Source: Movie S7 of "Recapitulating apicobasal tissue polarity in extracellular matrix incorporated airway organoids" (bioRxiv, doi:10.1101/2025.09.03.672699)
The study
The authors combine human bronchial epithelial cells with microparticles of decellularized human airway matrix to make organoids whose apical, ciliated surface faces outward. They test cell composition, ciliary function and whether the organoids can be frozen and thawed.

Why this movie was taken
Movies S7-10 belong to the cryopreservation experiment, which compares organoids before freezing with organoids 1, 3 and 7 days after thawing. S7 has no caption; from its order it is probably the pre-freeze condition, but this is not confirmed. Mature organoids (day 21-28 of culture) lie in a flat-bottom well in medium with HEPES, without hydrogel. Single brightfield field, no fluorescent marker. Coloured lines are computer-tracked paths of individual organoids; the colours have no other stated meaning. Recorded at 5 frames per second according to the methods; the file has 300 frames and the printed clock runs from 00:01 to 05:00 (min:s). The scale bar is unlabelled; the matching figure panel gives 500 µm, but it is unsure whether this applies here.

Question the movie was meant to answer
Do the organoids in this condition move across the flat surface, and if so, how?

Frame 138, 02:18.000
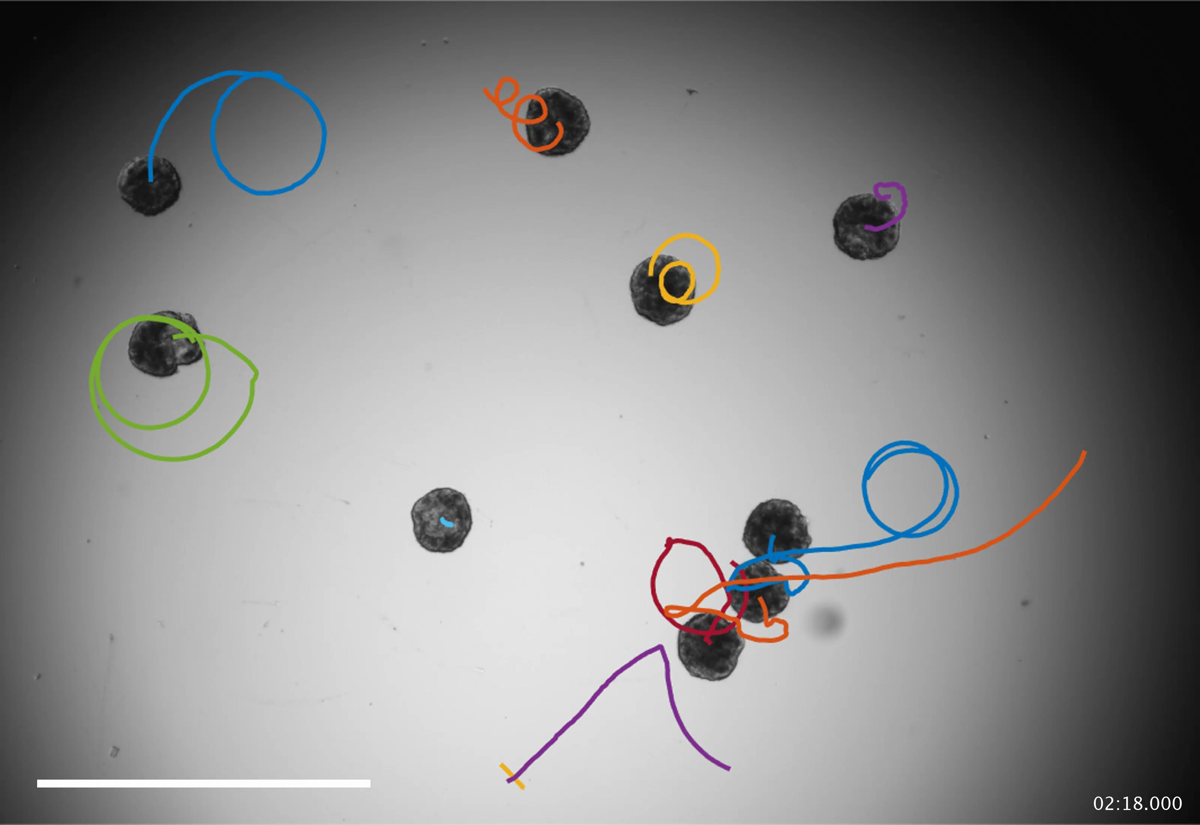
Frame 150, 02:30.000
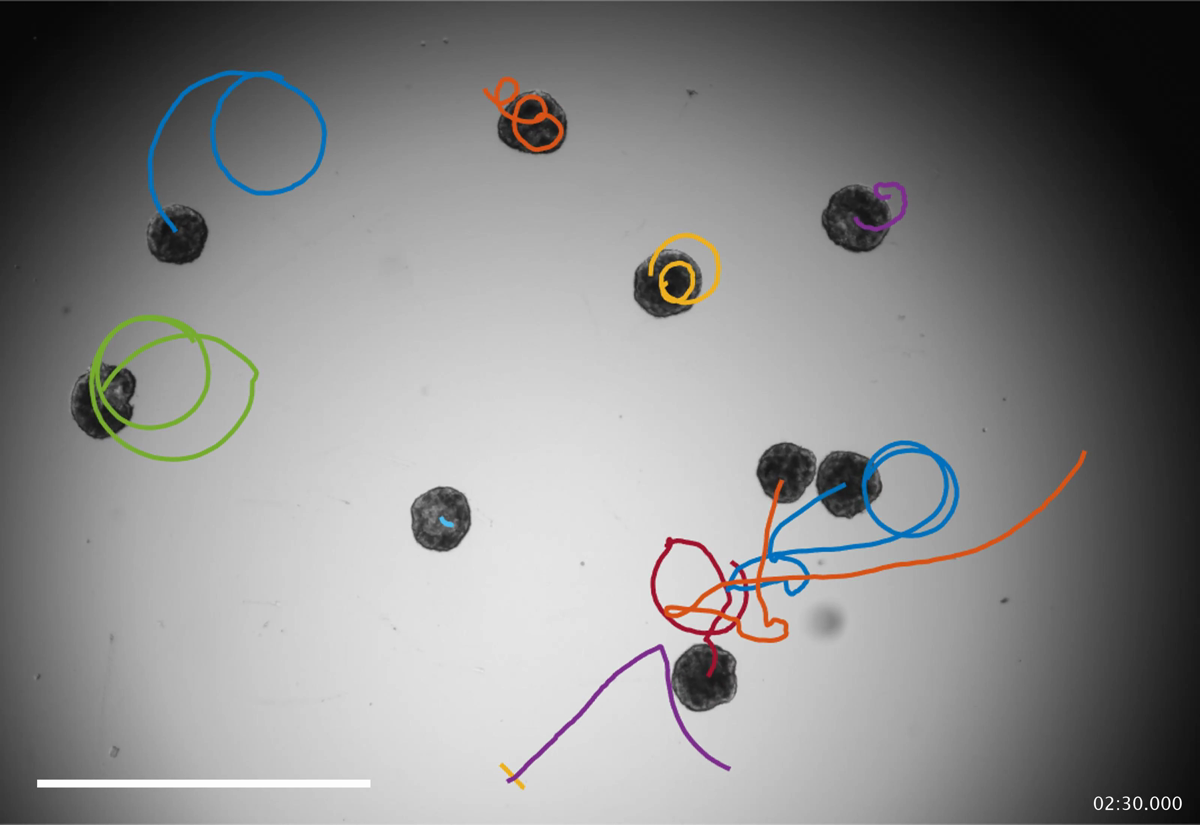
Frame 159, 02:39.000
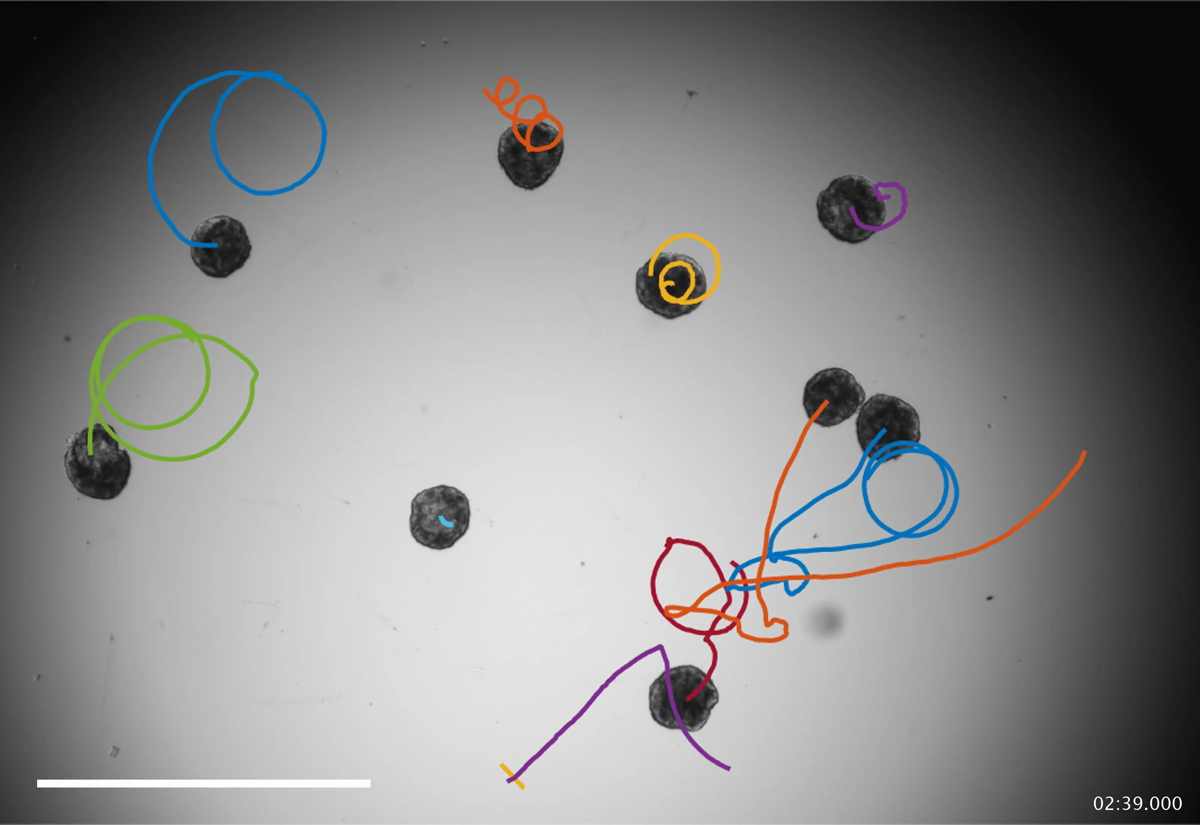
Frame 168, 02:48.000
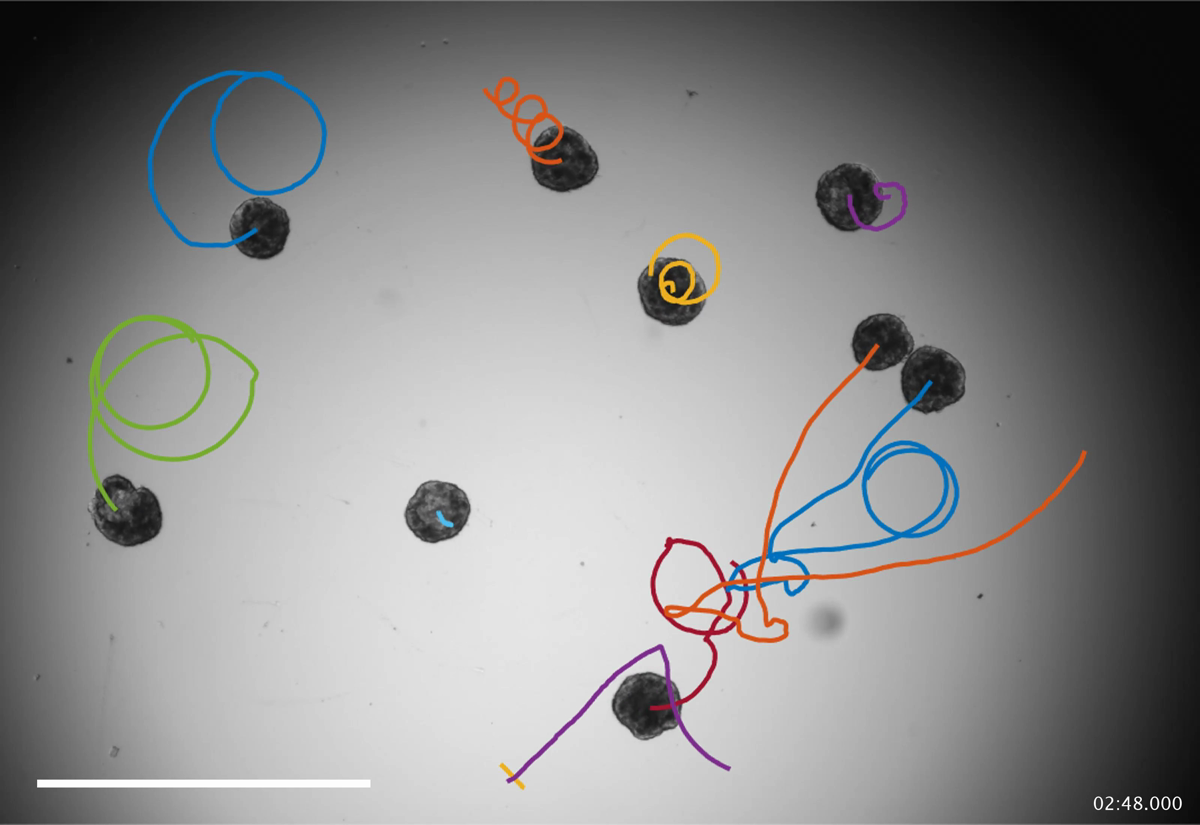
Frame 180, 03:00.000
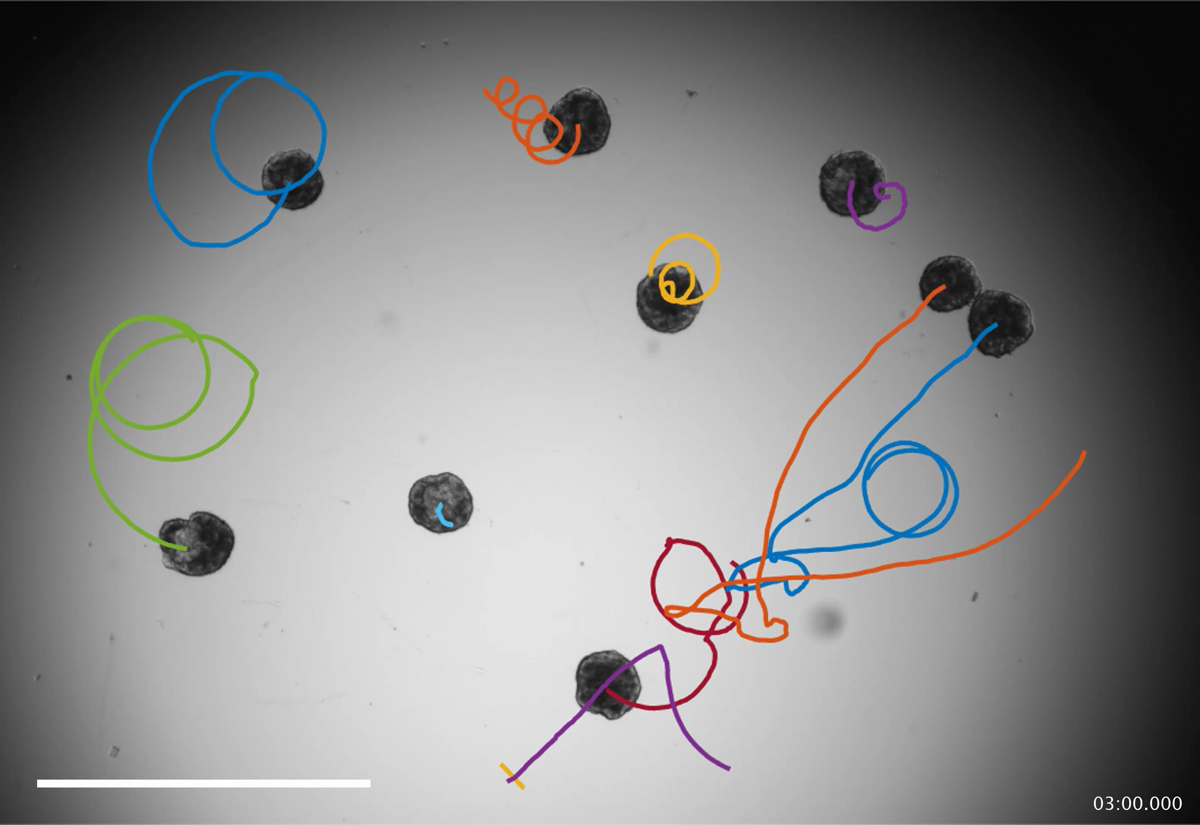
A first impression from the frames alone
Two clockwise-turning organoids couple and swim nearly straight. Seen: alone, the fast organoid closes a loop in about 35 s. Beside its neighbour it crosses several body diameters on a nearly straight path that later bends gently counterclockwise. Spacing stays near one diameter, and the bodies turn only with their shared axis. Both turned clockwise alone, so cancelling opposite spins does not explain it. Inference: two offset thrusts plus a non-slipping contact (mucus, meshed cilia or adhesion) suppress the torque. Contact would then turn local circling into net transport, so travel distance would depend on organoid density as well as ciliary health. Only one pair is seen, and no cilia are resolved.

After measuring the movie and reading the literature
Touching airway organoids can stop each other spinning
In four out of four pairs of free-swimming human airway organoids that stayed in contact, the faster-spinning one slowed its spin, and one pair then travelled nearly straight while another kept circling together.

First, what could not be tested: no flow tracers, mucolytic, controlled separation or density series exist here, so what holds the organoids together, and whether density alters swarm readings, is unknown.

These organoids are small balls covered in beating cilia, and many circle when alone. I re-tracked them and measured body spin from surface texture. The fast organoid spins at 10.4 deg/s and its heading turns at 10.3 deg/s, so a straight path means a body that is not yawing.

The first reader's observation holds. At frames 140-200 the fast circler and its neighbour travel about seven diameters in contact with almost no net turn. Their spins differ by a median 0.5 deg/s, against 8.8 before they met. The neighbour, however, was already nearly straight.

The cleaner evidence was missed. The same two first docked at frames 54-85. The fast one's spin fell from 10 deg/s to zero within about 20 s and the pair ran nearly straight. Its texture still matched its solo face (0.90-0.97; null median 0.42), so it had not rolled over, and contact is the likely cause. Locking was not perfect: the spins still differed by 2.2 deg/s.

The claimed window is less clean. It follows time in a three-organoid cluster, after which neither face clearly matches its solo face; a roll could have changed their thrust. The purple organoid shows this can happen: on touching red it shows a new face within four seconds, stops spinning, and then swims straight alone.

Counting all lasting isolated contacts in the four movies measured, the faster spinner slowed in 4 of 4 pairs. Tight locking appeared in 2 of 5 episodes, and straight transport in 1 of 4 pairs. The S8 doublet kept circling at about -3.5 deg/s. One S10 circler lost most of its spin and regained it on release. S9 had no lasting contact. Brief S8 touches left no lasting change, and isolated straight swimmers occur in every movie measured. The pair's speed also exceeds the average of its solo speeds, so simple addition of two fixed thrusts is not enough (inference).

I conclude that lasting contact suppresses relative spin; whether the pair then goes straight varies. The paper displays these traces in Fig. 6I and plots only velocity. Permanently fused airway spheroids with measured curvature are known (AggreBots). What is left as new is temporary docking with spin loss, from few pairs, hence a modest score.

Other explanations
1. Roll, not coupling. Excluded for the first docking up to frame 80. Open for 138-231, about 0.4. Real in 1 of 1 clear case in S7: purple touches red at 29-36, face match falls from 0.92 at 32 to 0.47 at 36, spin goes from about 2.9 to 0.0-0.2 deg/s, and it then swims ALONE at straightness 0.98.
2. The slow-turning neighbour sets the course. It turned only 1.2 deg/s alone. Compatible with coupling; not separable with one pair.
3. Straight swimming is ordinary. Isolated organoids reach straightness of at least 0.9 over 45 s in 4 of 4 analysed movies (3, 13, 2 and 13 windows of 24, 33, 13 and 30). True; straightness alone is unremarkable.
4. Hydrodynamic or lubrication binding without adhesion. Not tested.
5. Cancelling opposite spins. Against it in the first docking: both clockwise alone. Not excluded later, because the faces changed.
6. Drift or convection. Against: another organoid in the field averages 0.2 px/s.
7. Tracker artefact. Excluded by independent re-tracking and texture registration.

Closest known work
Nearest: PMC12467051 AggreBots (opened by passage). Human airway ciliated spheroids deliberately fused into two-, three- and four-unit bodies; translation, rotation and curvature measured; loop-like and linear paths reported; 1000-cell two-unit bodies did not differ significantly in speed from single bodies. Same: multi-unit ciliated airway body with a curvature readout. Differs, and left as new: free mature organoids docking, with spin lost within about 15-20 s and, in one S10 case, regained on release. PMC11888266 is its preprint (title and opening only).

PMC10811512 Anthrobots (opened by passage): circular, linear and curvilinear classes; circular-linear transitions almost nonexistent; conversions to an irregular class put down mostly to collisions; fused 'superbots'. Differs: no body spin or bound-pair analysis in the passages read.

PMC10300678 squirmers near walls (opened by passage): theory of contact clusters; cites droplet dimers. Differs: idealised symmetric swimmers.

PMC7616083 aggregate random walkers (title and opening only): adhered swimmers whose propulsion sums.

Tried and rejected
Segmentation and linking worked; the dark corner ends the pair's tracks at frames 201-206. A check failed (missing file), redone in 21. A check partly failed; its low same-organoid matches compared different yaw angles, so a check took the best match over all solo frames, with a null. Even within one solo circler the match falls to 0.62 at large yaw differences, so a low value alone does not prove a roll. A check timed out for S2, which was only viewed. A check gave no output, redone in 34. A check reports high face values (0.80, 0.88) for frames 91-201, but its 'before' frames lie inside the earlier docking, so they do not show that solo faces were kept. S10 (0,1) face 0.72 is ambiguous about roll. Two S10 spins near +-35 deg/s are registration failures. After frame 238 in S10 (0,1), spins and axis diverge as the pair parts. Searches 27-29, 35, 36 and 38 gave no closer case.

